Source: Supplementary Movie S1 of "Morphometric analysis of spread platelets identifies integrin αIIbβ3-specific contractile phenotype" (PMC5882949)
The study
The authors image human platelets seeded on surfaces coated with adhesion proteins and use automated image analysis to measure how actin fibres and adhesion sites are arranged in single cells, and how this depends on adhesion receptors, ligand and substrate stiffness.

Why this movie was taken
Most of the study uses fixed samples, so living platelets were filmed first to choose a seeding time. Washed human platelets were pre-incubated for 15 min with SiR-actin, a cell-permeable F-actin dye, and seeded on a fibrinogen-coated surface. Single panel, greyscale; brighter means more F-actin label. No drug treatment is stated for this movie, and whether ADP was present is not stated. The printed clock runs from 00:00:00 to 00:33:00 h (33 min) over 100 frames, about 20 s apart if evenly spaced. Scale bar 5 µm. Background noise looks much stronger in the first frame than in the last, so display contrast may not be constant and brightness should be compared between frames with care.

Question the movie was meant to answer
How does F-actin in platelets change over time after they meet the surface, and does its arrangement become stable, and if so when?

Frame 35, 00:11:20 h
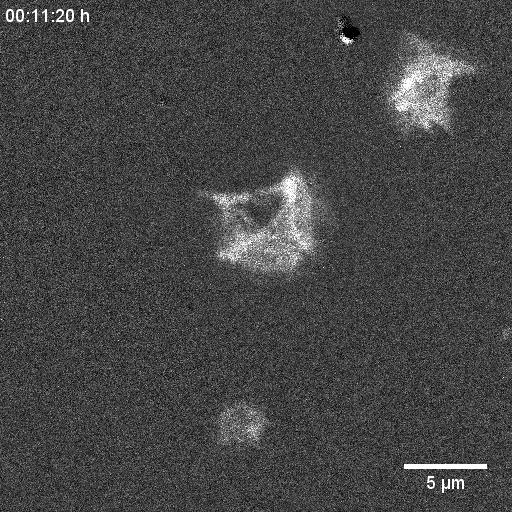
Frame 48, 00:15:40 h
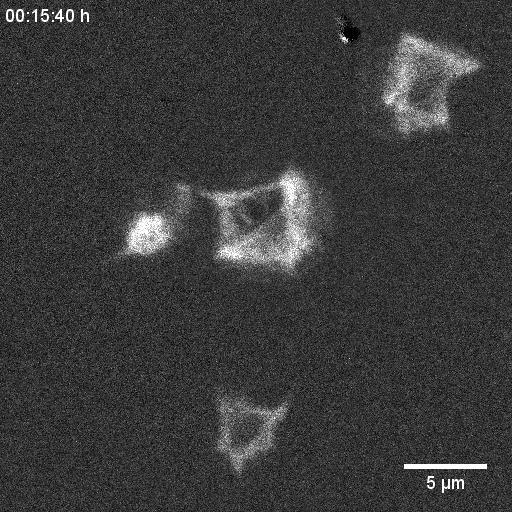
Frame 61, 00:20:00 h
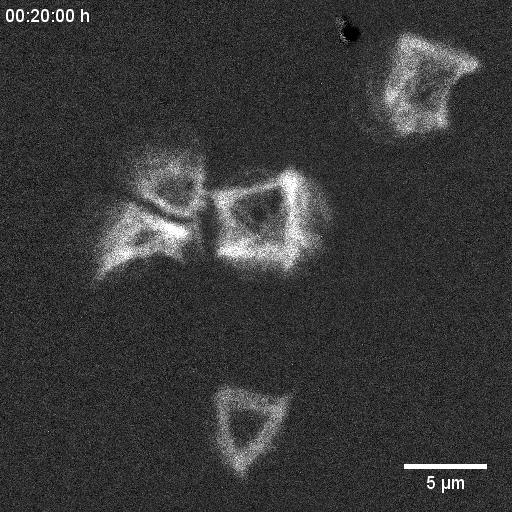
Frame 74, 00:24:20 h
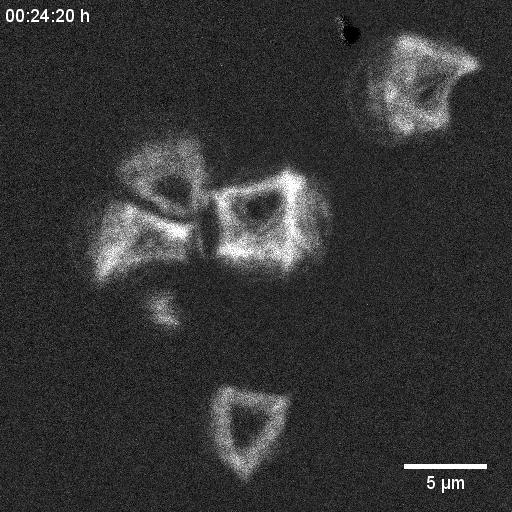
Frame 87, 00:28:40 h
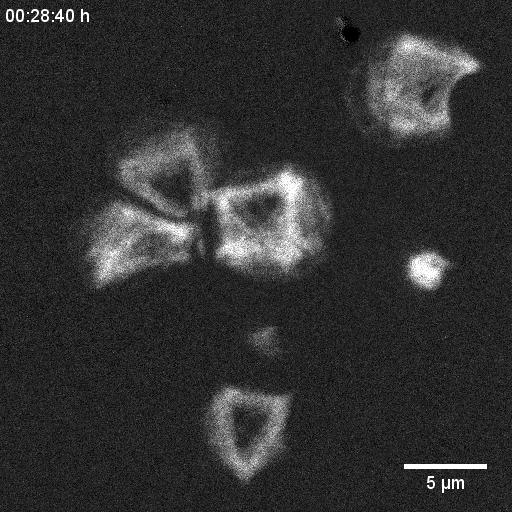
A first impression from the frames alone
Bands succeed one another outward: new bands form outside older ones, which then fade or blur. Seen: in the first platelet, the oblique band crossing the cell at about 8:20-12:00 loses definition while a straight band builds further out between the lower corners (about 14:00-16:40). By about 30-33 min that lower band looks patchier and a rounded veil has gained signal outside it. In the second platelet the inner band blurs while an arc strengthens outside it. In the fifth a second band appears about 1 µm outside the first. Inference: the frame may be renewed by serial assembly at successive outer margins, instead of arcs formed at the edge flowing inward as in many spread cells. The corners would be permanent and the bands temporary. The notes treat these as separate late edge events; outward succession would link early consolidation with late remodelling. The first platelet's early oblique band might instead have shifted outward, which these samples do not exclude.

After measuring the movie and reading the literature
Platelet actin bands do not all move outward
Of three spreading platelets said to replace inner actin bands with outer ones, only one clearly does; in another the new band appears at the edge and its position shifts inward toward the older band, and in the third a new band appears between an older band and the rim.

Whether labelled actin physically moves could not be shown: that needs photomarking. Held-out fits with fixed or moving bands did not settle it in either cell tested. What follows concerns band positions and amounts.

A platelet settling on fibrinogen builds a frame of actin bundles between corners. The first reader proposed that this frame is renewed by bands assembled ever further out, while inner ones fade. A new band does appear outside an older one in 3 of 3 named platelets. The older band is lastingly lost in only 1 of 3.

In platelet 1 the lower band starts as a faint curved line at the margin. Its middle then shifts inward by 0.88 um between frames 31 and 65, until it lies level with its corners. One of three narrow column blocks follows it continuously from frame 29; the other two detect it only from frames 41-43, again moving inward. The oblique band dips briefly and then roughly doubles, so it is overtaken rather than lost. This is the reader's own refuting result. A later concave shape in my first tracking may be a switch between ridges and is withdrawn.

In platelet 2 the new band lies between the older band and an earlier rim, and the older band strengthens at 5 of 5 rows.

Platelet 5 fits the proposal. Its inner band falls as another rises about 1 um further out, at 4 of 4 positions. The within-frame ratio reverses from 3.86 to 0.24, which the authors' contrast stretch and drift cannot explain. Sliding remains possible, since simultaneous peaks are near noise and fixed bands fit only marginally better than moving ones.

Tightening by myosin could explain platelet 1, but no marker was imaged, and 7 of 8 single-band sides drift slightly outward, so inward tightening is no general rule either. Late blur in platelet 1 is not fully excluded.

The paper describes outward movement, 3-5 min of remodelling and then a stable arrangement. Supplementary Fig. S1 shows part of these changes without comment; Fig. S6 compares only 1 h with 4 h. Inward arc fusion is established in U2OS cells. The nearest live platelet study could not analyse individual fibres.

What remains is corrective and small: in three platelets from one movie, band changes have no common direction.

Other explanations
1. General outward serial renewal (first reader). For: platelet 5, 1 of 3. Against: platelets 1 and 2. About 0.07.
2. Display scaling or subtraction. Real and adds to apparent fading; cannot move a ridge or reverse a within-frame ratio. About 0.03 for the whole.
3. Drift or defocus. Debris is stable and platelet 2's edge width stays 0.59-0.44 um. Against me, platelet 1's top edge reads 0.43-0.69 um and then 1.15 um in the last sample, so late blur there is not excluded. About 0.05.
4. Platelet 5 band slides outward instead of being replaced. Held-out rms: two fixed 0.102 and 0.086, two moving 0.103 and 0.091 (x=164, 184): fixed is only marginally better, so sliding is not excluded, about 0.35.
5. Platelet 1 inward shift is reassembly at successive inner positions: not excluded, about 0.35.
6. SiR-actin loading or stabilisation: explains general brightening, may slow turnover; untestable here.

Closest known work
Nearest: PMC4714978 (passages opened). U2OS arcs flow centripetally and fuse into thick bundles attached to adhesions. Same: edge band shifts inward and joins another. Differs: large cells, tagged actin and contractile markers. Left as new: one platelet example, without proof of filament flow.
PMC8391736 (passages opened): concave actin arcs between adhesions in U2OS; NM IIA builds tension. Related mechanism only; I could not secure concavity here.
PMC10465724 (passages opened): live SiR-actin platelets with traction force, stable hotspots while force grows over about 30 min. Nearest platelet study; states live resolution was too limited to analyse individual fibres.
PMC4458878 (passages opened): Lifeact mouse platelet nodules, no band succession in passages read.
PMC7281675 (passages opened): spreading by IRM and SiR-tubulin. PMC5514131 (passages opened): prostacyclin reverses stress fibres. Neither shows this.

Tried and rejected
Wide kymographs blurred bands; narrow ones used instead. First sagitta tracker hopped between bands; redone, but late concavity withdrawn as a possible ridge switch. Low-prominence double-peak test gave 12 false peaks in 44 background profiles; redone. Fixed-versus-moving fits did not settle translation in either cell.

